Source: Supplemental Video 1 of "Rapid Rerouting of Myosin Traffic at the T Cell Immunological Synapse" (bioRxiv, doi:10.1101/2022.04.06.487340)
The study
The authors use an ex vivo motility assay. Jurkat T cells settle on antibody-coated coverslips, are opened with detergent and lightly fixed so that their actin stays in place, and purified fluorescent myosin motors are then added with ATP. Single motors are tracked on the cell's own actin by TIRF microscopy, comparing motors, coverslip surfaces and actin inhibitors.

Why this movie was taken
It is the myosin-5 example on anti-CD28 alone, the non-activating control surface (no anti-CD3), with no inhibitor. Red: actin stained with TMR-phalloidin, taken as a single still image before the myosin recording. Green: added recombinant myosin-5 (YFP-tagged HMM fragment), not the cell's own myosin. The cell is not alive. The paper calls the thin actin projections at the cell edge surface-attached microvilli. Single panel, 30 × 30 µm; recorded at 2 Hz (0.5 s per frame, 301 frames, about 150 s); 23 °C. No clock or scale bar in the frames.

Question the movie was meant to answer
Where on the actin of a non-activated T cell does myosin-5 bind and move, and does its movement have any preferred direction relative to the cell centre?

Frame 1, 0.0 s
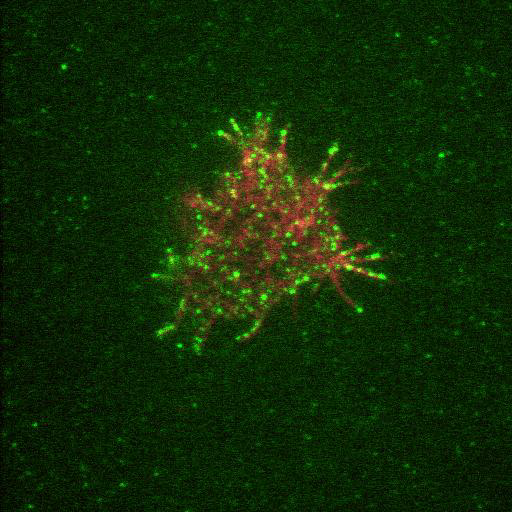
This is the actin skeleton of a dead, opened Jurkat cell, lightly fixed so that its filaments serve as static tracks for added myosin-5. Each myosin-5 HMM is a two-headed fragment without the cargo-binding tail. In other assays such motors walk hand over hand, taking roughly 36 nm steps toward the filament's barbed end and spending one ATP per step. With the cell's own actin dynamics stopped, directed movement should come from the motors and so report how the filaments are oriented. Microvillar cores are generally parallel bundles with barbed ends at the tips, so outward runs are expected there. A mesh of mixed polarity under the cell body should give runs in many directions.

Motors have already bound across the cell, at far higher density than on the surrounding glass, so binding is largely actin-dependent. On this non-activating surface the actin forms an irregular patchy mesh with groups of thin surface-attached microvilli, and no continuous peripheral ring is evident. Myosin-5 sits as scattered puncta over the mesh and along the microvilli, with bright clusters at many tips. This probably reflects motors that walked out before recording began and stalled where the track ends, but direct tip binding could look the same. One frame cannot show direction.

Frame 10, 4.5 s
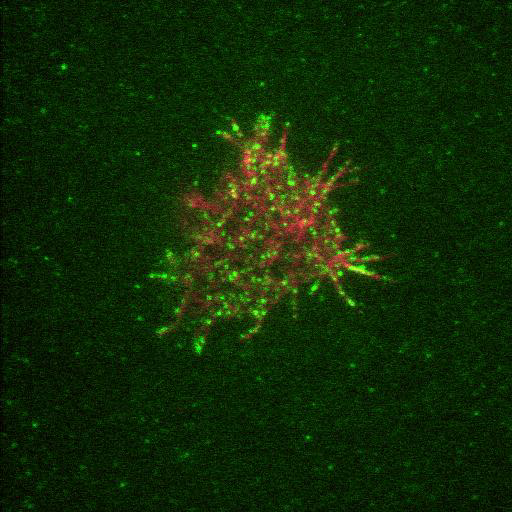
Myosin-5 is turning over rapidly on the fixed actin, and the first runs that can be followed along microvilli go outward. On an upper-flank microvillus a punctum moves about 0.7 µm toward the tip in 3 s, and on the bent microvillus opposite another covers a similar distance in 2.5 s. These speeds, roughly 0.2 to 0.3 µm/s, are below the 0.42 µm/s reported for myosin-5 HMM on single filaments (PMC3777900), perhaps because of the ATP level or the crowded native bundles.

On the curved microvillus, the tip cluster fades within about 2 s. Motors occupy the shaft at 2.5 to 3 s and creep outward, but the punctum seen nearer the tip from 3.5 s lies too far out to have walked there from them. It probably landed directly. Loading from solution and outward walking therefore both supply the outer shaft.

Tip clusters are short-lived on some microvilli, while other tips stay or become occupied. Motors probably pause at the track end, detach and are replaced. Over the mesh, puncta rearrange with no common direction evident, whereas several spots on the glass stay put, probably stuck motors.

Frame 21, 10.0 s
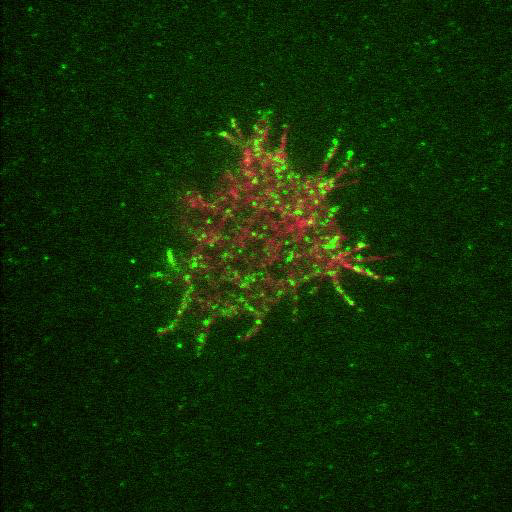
Myosin-5 walks outward along several microvilli, slowly enough to follow from moment to moment. On the lowest upper-flank microvillus, motors shift about 1.4 µm toward the tip between 0 and 6 s, and two lower-edge microvilli carry puncta outward by 0.8 to 1 µm over about 6 s. No clear inward run is seen. At 0.15 to 0.25 µm/s, crossing a 2 to 3 µm shaft takes 10 s or more. One-way movement along these bundles supports barbed ends at the tips.

Direct binding adds to this supply. Two neighbouring upper-flank microvilli that carried little motor at 4.5 s gain tip puncta by 7 to 8 s and hold brighter clusters at 10 s, while parts of their shafts stay sparsely occupied. Some of those motors probably landed near the tip. The bright tip cluster on the bent microvillus opposite has thinned.

At one edge, motors crowd a short rod whose phalloidin signal is about half the average over the cell body. It is probably a thin bundle that binds motor well. Puncta on the mesh still move without a shared heading.

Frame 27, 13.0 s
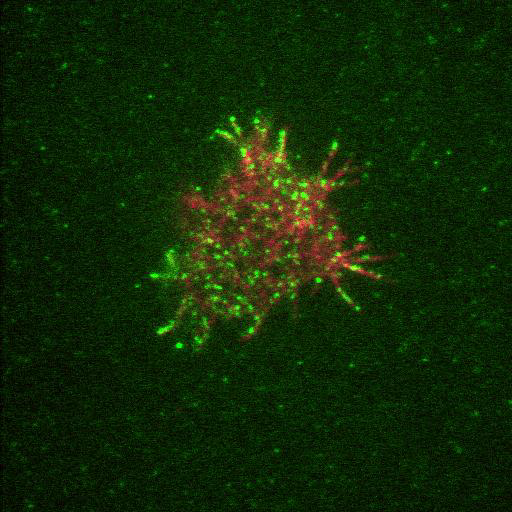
Myosin-5 keeps walking outward on shafts that load at different times. On the curved microvillus, motors lie along most of the shaft at 10 s. One group starts near the inner shaft at about 7 s and has advanced roughly 0.6 µm by 13 s, at about 0.1 µm/s, while only a few puncta lie near the tip. A lower-edge microvillus shows a faster run, about 1.2 µm in 5 s. Outward shifts without inward ones fit parallel filaments with barbed ends at the tip.

One nearly bare apical microvillus loads its shaft from about 11 s and is occupied to its tip by 13 s. At walking speed a motor could advance only about half a micrometre in that time, so much of this load probably bound directly along the shaft.

The two upper-flank tips that were bright at 10 s then diverge: one dims by 11 s and refills within about a second, while the other empties and stays sparse. Tip occupancy therefore depends on each microvillus's own supply of motors.

A dense cluster on the mesh near the cell edge disperses within about 1 s, probably by detachment. Mesh puncta still show no common heading.

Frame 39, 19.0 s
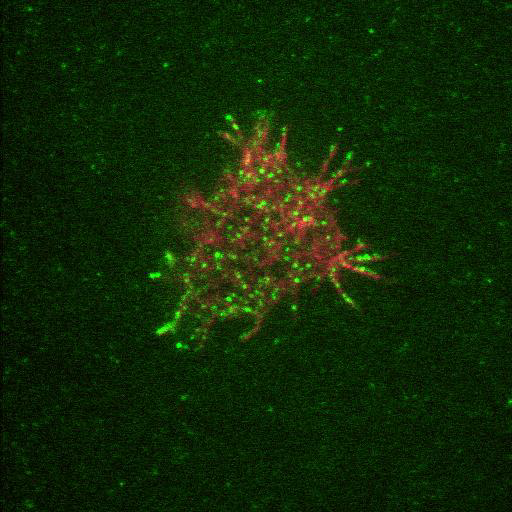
Myosin-5 crosses much of several microvilli in sustained outward runs. On the lowest upper-flank microvillus a punctum moves about 1.3 µm toward the tip between 9.5 and 15 s; in the lateral fan another covers about 1.4 µm between 9 and 17 s. On the curved microvillus a run starting at 14 s is still moving toward the tip at 19 s. Speeds are near 0.2 µm/s, and no clear run goes inward, so these bundles behave as parallel tracks with barbed ends outward.

Loading remains patchy. The upper-flank microvillus that refilled its tip by 12 s has lost that cluster by 15 s and keeps one mid-shaft punctum, carries motors along its outer shaft and tip by 16 s, stays loaded to 18 s, then thins by 19 s as its neighbour gains a cluster near its end. Because the actin is fixed, this on-off pattern probably reflects chance binding and release of a few motors, rather than changes in the track.

On the faint projection opposite, the outer end stays bright throughout while shaft signal is weaker and briefer, as expected if motors dwell where the track ends. Mesh puncta still move without a common heading.

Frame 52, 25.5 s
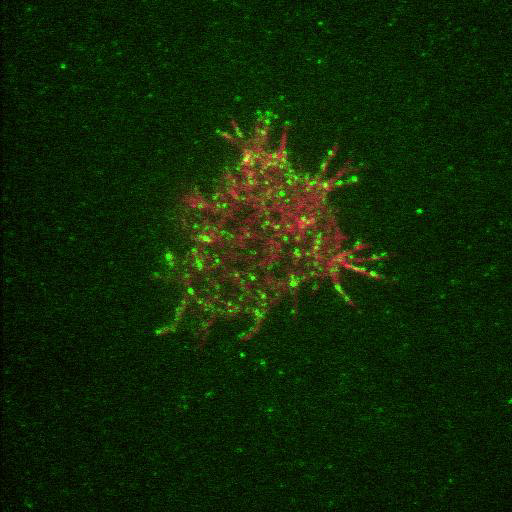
Myosin-5 advances outward as a moving group on the lowest upper-flank microvillus. It has only a few motors at 19 s, its lower shaft fills by 20 to 21 s, and the front of the dense signal moves from about 1 µm to more than 2 µm along the shaft by 25.5 s, as the shaft behind becomes sparser. A front speed near 0.2 µm/s matches the single runs, so walking toward barbed ends explains it better than faster detachment from the shaft alone. Other runs agree: on the curved microvillus one motor continues to near the tip by 22.5 s, after about 1.9 µm in 8.5 s, and several apical and fan runs also go outward.

The bent microvillus opposite keeps its thick tip cluster until 21 s, then loses most of it within about a second as a thinner file of motors remains. Of the nearby faint projection and short rod, the projection loses its tip cluster while the rod holds signal throughout. Tip residence is therefore variable, probably because some clusters are replenished and others are not.

Mesh puncta still move without a shared heading.

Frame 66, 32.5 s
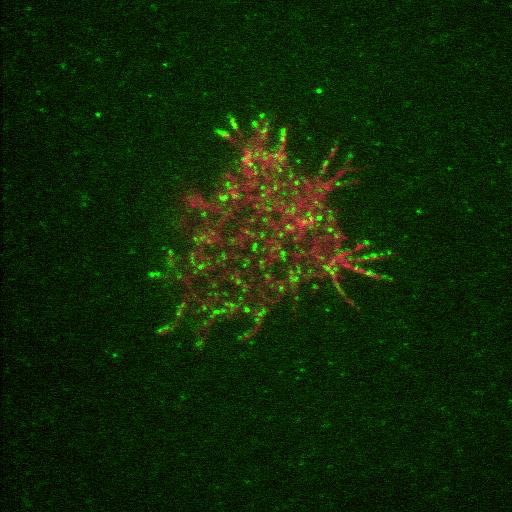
Myosin-5 loads several microvilli in succession and then walks outward along them. In the lateral fan, the middle microvillus is densely filled along its shaft by 29 s; the outer boundary of this signal moves steadily outward and breaks into separate distal puncta by 32.5 s. On the lowest fan microvillus, one run begins at the base at 26.5 s and is about halfway out by 32.5 s, showing that motors can enter a shaft at its base as well as land on it.

In the apical group, one microvillus shows motors moving up its shaft from about 27 s, while two others gain distal signal almost at once at 31 s, too abruptly for walking from the base. Those probably bound directly. Meanwhile the upper-flank group loses much of its load, and the rod dims as the faint projection beside it brightens.

From about 29 s, motors also line an arc of actin along the lower cell edge. This track runs across, rather than toward, the cell margin and meets the bases of two lower-edge microvilli. Mesh puncta still show no shared heading.

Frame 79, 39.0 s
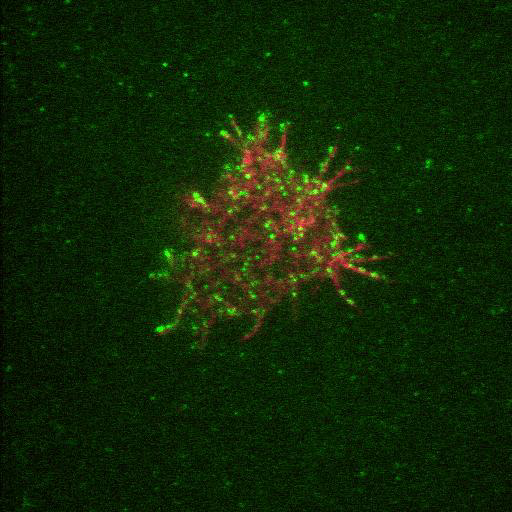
Myosin-5 moves from the cell edge into a lower-edge microvillus, one of the fastest outward movements so far. Motors had lined the edge arc at its base; from 32 s a cluster enters the shaft and advances about 1.4 µm by 35.5 s, near 0.4 µm/s, and the shaft is nearly empty by 39 s. This is good evidence that the mesh can feed a microvillus.

On the curved microvillus, a group of motors moves steadily from mid-shaft toward the tip between 33 and 38 s, at about 0.15 µm/s, leaving a sparser shaft. On the lowest fan microvillus, a run that began earlier near the base continues past mid-shaft. A separate punctum appears farther out at 34.5 s, but it is too far ahead to be the same motor and probably landed there.

The apical tips lose most of their clusters within 1 to 2 s, then partly refill. Motors also thin out on the edge arc without showing one direction. A dense cluster forms on an actin-rich lobe at 38.5 to 39 s; it appears within about a second, so it probably formed by binding rather than by slow gathering.

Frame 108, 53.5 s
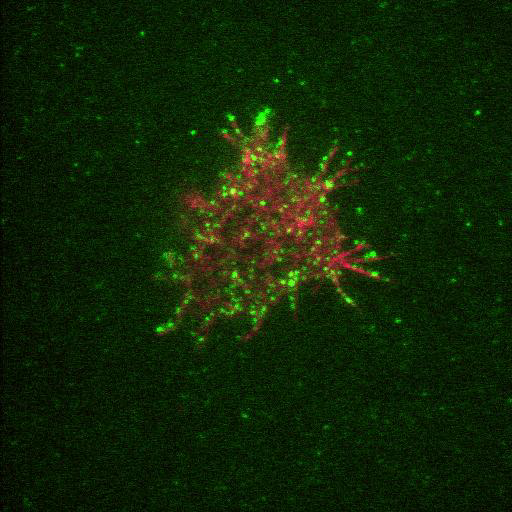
Myosin-5 runs outward in every microvillus group, while some motors stop for many seconds partway. Motors on both lower-edge microvilli move about 1 µm outward over 6 to 10 s, and apical, curved and fan microvilli show similar runs at roughly 0.1 to 0.25 µm/s. Only one clear inward displacement is seen, on the bent microvillus, and it may join two different motors. Outward movement is thus the rule on these bundles.

Pausing is not limited to tips. On the middle fan microvillus, a bright cluster holds nearly the same mid-shaft position from about 46 to 53.5 s, and on a lower-edge microvillus a punctum stays in place from 48 s. Both could be stuck motors, a local obstacle or successive replacements.

Near the base of the faint lower-edge microvillus, a dense stationary cluster builds from 50 s and persists to 53.5 s, with sparser motors along the shaft. A separate run on its outer shaft at 42 to 45.5 s began well beyond this site.

The lobe cluster is bright until about 42 s, breaks into smaller puncta and is gone by about 43.5 s. Mesh puncta still show no shared heading.

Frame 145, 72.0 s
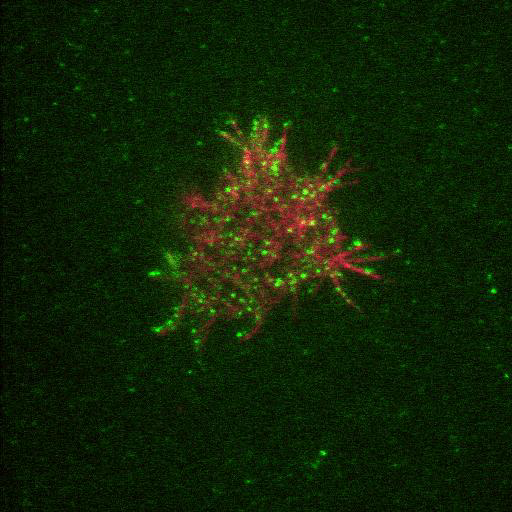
Myosin-5 is still walking outward on fixed tracks, and individual runs can be followed in most microvilli. On the curved microvillus a motor moves about 0.8 µm toward the tip from 60.5 to 68 s. The lowest upper-flank microvillus carries two successive outward runs of roughly 0.6 µm each, and in the lateral fan a bright punctum starts outward at about 70 s. Many such runs are visible in this interval and none is clearly inward, so the bundles keep one polarity as motors come and go.

A spot near the base of the faint lower-edge microvillus proves to be a recurring collection site. Its cluster disperses by about 56.5 s, a dense cluster forms at about the same place at 69 s, and only a smaller spot remains by 72 s. Several filaments may converge or end there. The second cluster leaves the shaft almost bare at 72 s, so this site does not simply feed the microvillus.

On the upper flank, one microvillus carries motors to its tip at 63 s and is nearly empty by 72 s. The central apical cluster shrinks by 66 s, rebuilds by 69 s, then separates into smaller puncta. Mesh puncta show no common heading.

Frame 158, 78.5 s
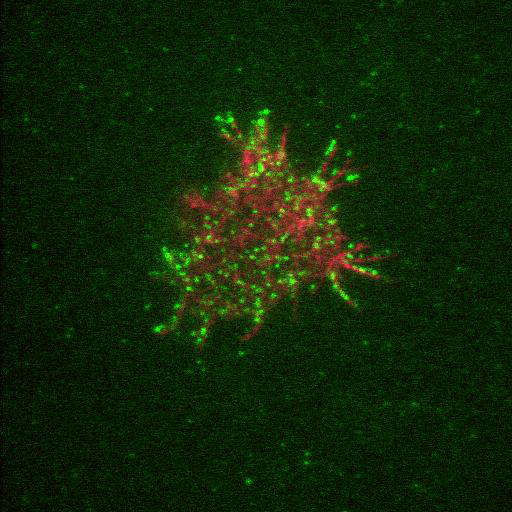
Myosin-5 reloads the upper-flank microvilli by both walking and direct landing. On the lowest of them, a motor already partway up the shaft at 72 s moves about 0.7 µm farther out by 76 s. On its neighbour a file of puncta shifts outward between 73 and 75.5 s, before a much denser load covers the outer shaft at 78 to 78.5 s. That last rise is too abrupt for walking, so several motors probably bound at once or in quick succession. In the lateral fan, a bright punctum continues outward to about 74 s, having moved about 1 µm in 4 s.

The faint lower-edge microvillus shows direct landing clearly. Motors cluster at its base at 74 s while separate puncta appear far out at 74.5 to 75 s, with a bare stretch between. The outer ones are too distant to have walked from the base in that time; one stays in place for about a second and then leaves.

The faint projection opposite loses its tip cluster at about 76 s as the rod beside it loads. Mesh puncta still show no common heading.

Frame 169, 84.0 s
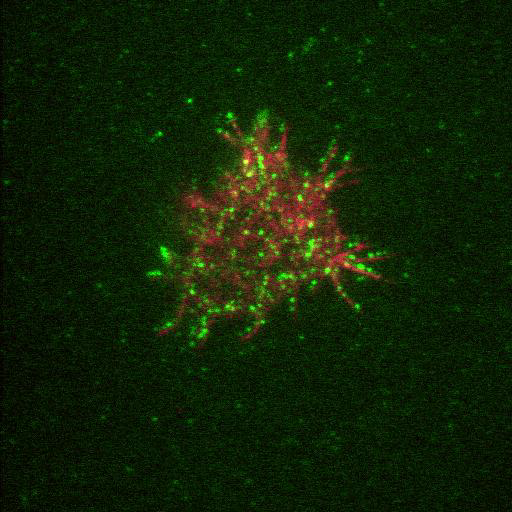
Myosin-5 clears from one well-loaded microvillus from the base outward as motors walk toward the tip. On the curved microvillus, motors occupy most of the shaft at 78.5 to 79.5 s. Outer puncta then advance at roughly 0.15 µm/s while the inner shaft thins, and by 83 to 84 s the brightest signal is at the tip. Runs outward in the lateral fan and on the upper flank at the same time agree with barbed ends distal. On the left of the two lower-edge microvilli, a slow group of motors has moved about 1.3 µm toward the tip over 10 s by 82.5 s.

Tip residence still varies. The dense upper-flank patches vanish within a second, and smaller tip puncta return by 82 to 83 s. The bent microvillus opposite keeps a weakening tip cluster until about 81 s, then loses it by 84 s.

From 83 s, motors again line parts of the lower cell edge, as they did around 29 s. Motors have moved along this arc in both directions, so it is probably a reusable track of mixed polarity. Mesh puncta still show no common heading.

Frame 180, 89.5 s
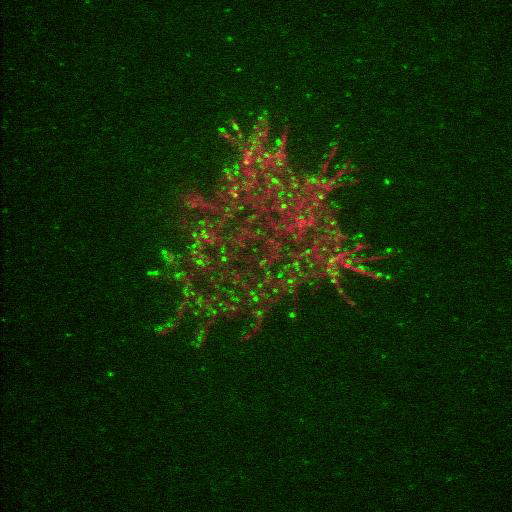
Myosin-5 loads the lowest fan microvillus densely and then walks outward along it. Motors fill its shaft from 84.5 to 88.5 s, partly by abrupt binding, and by 89.5 s the inner shaft is sparser while puncta remain farther out. A run that began near the base at 78 s has covered about 1.3 µm by 88 s. The uppermost fan microvillus has a file of motors at 86 s that thins within a second, so much of that load simply detached.

On the faint lower-edge microvillus, the basal site holds a dense cluster again at 84 to 86 s. A motor already well out on the shaft at 86 s then moves slowly outward and stays near the tip to 89.5 s. It started more than a micrometre beyond the basal cluster, so it probably did not come from that burst.

The curved microvillus loses its tip punctum soon after 84 s. A single punctum reappears at the tip at about 87.5 to 88.5 s without a loaded shaft behind it, probably a direct landing. Mesh puncta still show no common heading.

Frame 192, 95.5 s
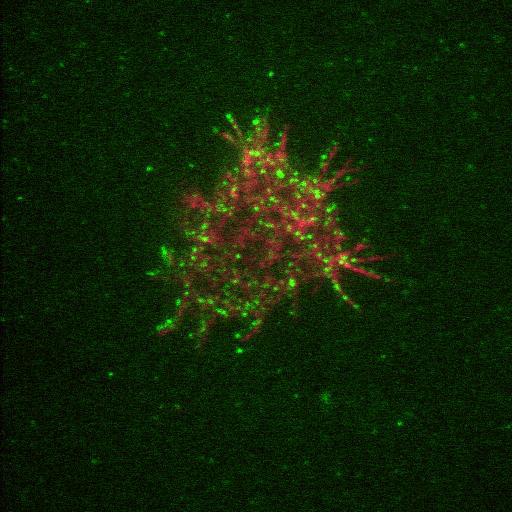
Myosin-5 makes one of the clearest single runs of the recording on the curved microvillus. A punctum on the shaft at 89.5 s moves steadily about 1.3 µm to near the tip by 95.5 s, at 0.2 µm/s, with fainter motors following. It was already far up the shaft when a dense cluster brightened near the base at 90 to 90.5 s, so that cluster did not supply it. Part of the basal cluster stays in place as the run proceeds.

The faint lower-edge microvillus shows the same behaviour. Its earlier end cluster leaves by about 91.5 s, and a new motor appears mid-shaft and walks to within a short distance of the tip by 95.5 s. The basal site holds a dense cluster again at 95 to 95.5 s, but again this run began beyond it, so the site looks like a local trap rather than a source.

The neighbouring fan's tips, well occupied at 92.5 s, are mostly bare by 95.5 s while motors remain around its base. Supply therefore changes independently on adjacent bundles. Mesh puncta show no common heading.

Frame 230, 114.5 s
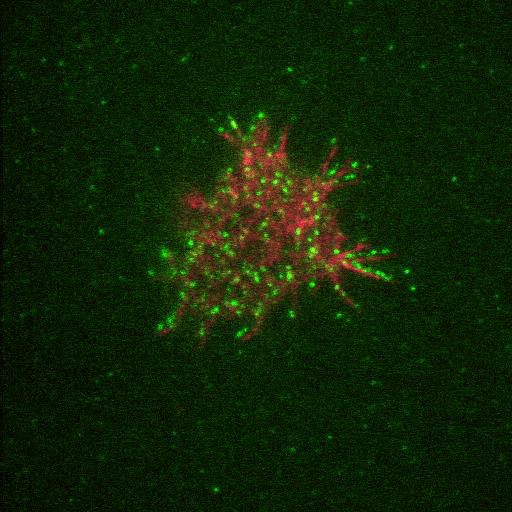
Myosin-5 continues to make separate outward runs, and no clear inward run interrupts them. On the curved microvillus, motors line the shaft at 95.5 to 96.5 s, the brightest signal moves close to the tip by 98.5 s, and the outer shaft is nearly bare by 102 s. A new run starts on its outer shaft at 109 s and approaches the tip by 114.5 s. The faint lower-edge microvillus carries several runs along its outer shaft, including one of about 1.5 µm ending at the tip.

The fan refills meanwhile. On its lowest microvillus a run begins near the base at 109 s and moves steadily outward to 114.5 s, while a dense cluster farther out at 111.5 s gives way to smaller puncta. Two populations at different positions thus share one shaft. In the apical group, several tips are bright together at 105 to 108 s, but only some remain occupied afterward, so residence again varies.

The recurring basal site is weak at 98.5 s, holds motors again from about 103 to 108 s, and is weaker afterward, consistent with a local trap. Mesh puncta show no common heading.

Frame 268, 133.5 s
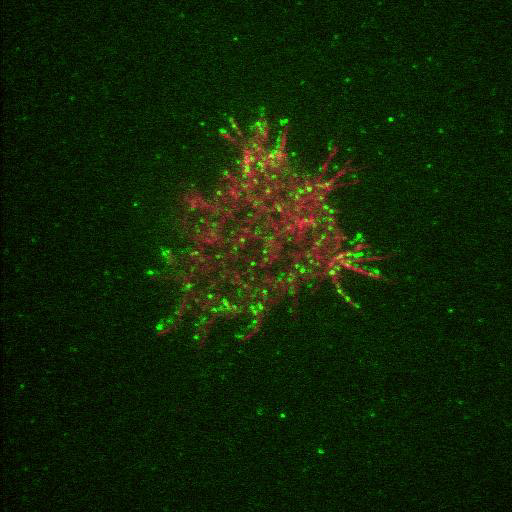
Myosin-5 walks outward on all the main groups of microvilli. In the lateral fan, several runs cover 1 to 1.5 µm, including one from the inner to the outer shaft of the lowest microvillus between 120 and 129 s. On one apical microvillus, motors crowd the lower shaft at 130.5 s; a punctum already halfway up at 131 s then moves about 0.7 µm and reaches the tip by 133.5 s, at about 0.3 µm/s. The tip cluster there therefore came from mid-shaft, not from the crowded base.

The curved microvillus is sparse at 121 s and has a tip punctum by 124 s. A dense group loads its lower half at 128 s and moves outward along the shaft to 133.5 s. On the upper flank, one shaft fills at 123 to 124 s, several outer ends are bright at 127 s, and most are bare by 133.5 s, so release outpaces supply there. The central apical cluster grows by 127 s and is smaller by 133.5 s.

Motors once more line the lower cell edge at 133.5 s, which supports a reusable track along the margin. Mesh puncta show no common heading.

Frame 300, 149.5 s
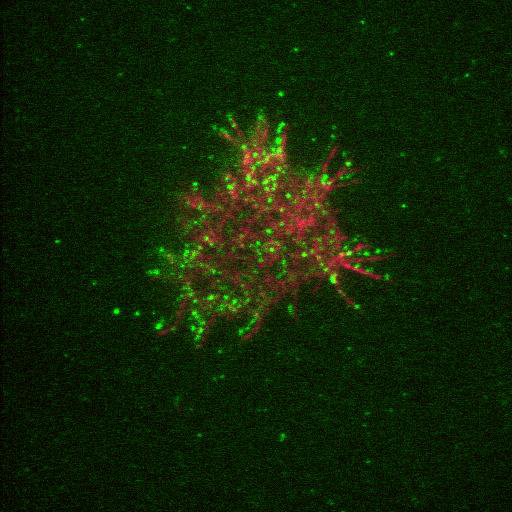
Myosin-5 is still walking outward late in the recording, much as it did at the start. On the lowest upper-flank microvillus, motors travel from near the base at 142 s to the outer shaft by about 148 s, roughly 1.8 µm at 0.26 µm/s. On the lowest fan microvillus another run covers about 1.5 µm between 137 and 143.5 s, and on a lower-edge microvillus one covers about the same distance between 138 and 143.5 s. These continuous movements show outward transport toward barbed ends without having to infer it from shaft and tip brightness.

One apical microvillus is nearly bare in its upper part until about 147 s, then carries motors almost to its tip by 149.5 s as a denser load advances up its lower shaft. The bent microvillus opposite the fan keeps its tip cluster throughout, by slow release or replenishment.

Mesh occupancy shifts without a common heading, and the phalloidin-rich lobe is sparsely occupied at the end, so actin density alone does not set binding. Overall, runs in microvilli are strongly outward, whereas runs across the mesh go toward and away from the cell centre about equally often.

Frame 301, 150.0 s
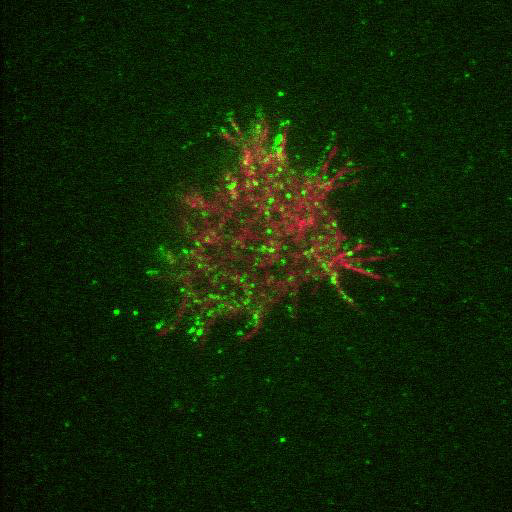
Myosin-5 can bind or leave within half a second, a time in which a walking motor moves only about 0.1 µm. On the upper flank, the dense basal cluster disperses and the file of motors already present along the adjacent shaft becomes brighter and more even. New motors probably bound along that shaft, though it was not empty before. The lateral fan loses most of its outer puncta and the curved microvillus loses its tip punctum, so release can be abrupt. New puncta on the curved microvillus's outer shaft lie too far from its persistent basal cluster to have walked from there, so they landed directly or came from a dim motor already on the shaft.

The tip cluster on the bent microvillus persists, while a dense mesh cluster below the apical group disperses. Binding and release thus set how much motor each microvillus carries from moment to moment, while walking, which takes seconds, sets the direction in which bound motors go.

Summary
Myosin-5 uses ATP to walk along the fixed actin of a dead, opened Jurkat cell, and its direction reports filament polarity. From 0 s, motors occupied both the mesh and the surface-attached microvilli. They bound, moved and left within seconds throughout. On every microvillus group, puncta could be followed walking outward, mostly at 0.1 to 0.3 µm/s (median about 0.2), slower than the 0.42 µm/s reported on single filaments (PMC3777900). Clear examples are the curved microvillus (14 to 22.5 s and 89.5 to 95.5 s), the lowest fan microvillus (26.5 to 41.5 s) and the lowest upper-flank one (142 to 149 s). Most runs began partway along a shaft, so motors often landed there directly; a few entered from the base (32 to 35.5 s). Abrupt gains and losses (78.5, 150 s) reflect binding and release rather than walking. Some tips held motors for many seconds, others did not, and motors also paused mid-shaft (46 to 59 s). Runs in the mesh had mixed headings. The pattern persisted to 150 s without progressive accumulation at tips.

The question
The movie answers this well. Myosin-5 binds the mesh and the microvilli, landing on microvilli about 1.5 times as often per area as on the mesh, and 30 to 50 times as often on cell actin as on glass. Tips are enriched on the bent microvillus, the faint projection and much of the apical group, but not on the curved microvillus or lower fan. In microvilli, movement is strongly away from the cell centre: with strict tracking, 225 directed runs went outward and 2 inward, as expected for barbed ends at the tips. In the mesh, 41 directed runs went outward and 48 inward, so no radial preference is evident. Crowding limits mesh tracking, so weak or local biases there cannot be excluded. As a check, myosin-6, which walks the other way, ran mostly inward on the protrusions of another cell.

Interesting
1. Motor load does not follow phalloidin signal. A short rod with about half the body's phalloidin is among the most heavily loaded structures (0, 19, 77, 98 s), whereas a phalloidin-rich lobe is usually sparse. The rod may be a thin, well-exposed bundle; the lobe's actin may be inaccessible or too far from the glass. The mismatch is clear, its cause uncertain. Electron microscopy, or actin imaging at several depths, would test this.

2. Several motors can appear on a shaft within about 0.5 to 1 s (31, 78.5 s), and outer puncta can land far from the base (74.5 to 75 s). Chance landings, motor aggregates or cooperative binding could explain the bursts. I am confident of direct landing, not of cooperation. Faster imaging at lower motor concentrations, with landing statistics and spot intensities, would separate these.

3. One site at the base of the faint lower-edge microvillus holds nearly stationary motors again and again (25 to 33, 50 to 56, 69, 85, 95.5, 103 to 108 and 121 to 143 s), while most runs on that shaft begin beyond it. Converging barbed ends may trap motors there. Recurrence is convincing, trapping moderately so. Correlated electron microscopy and pointed-end-directed myosin-6 would test it.

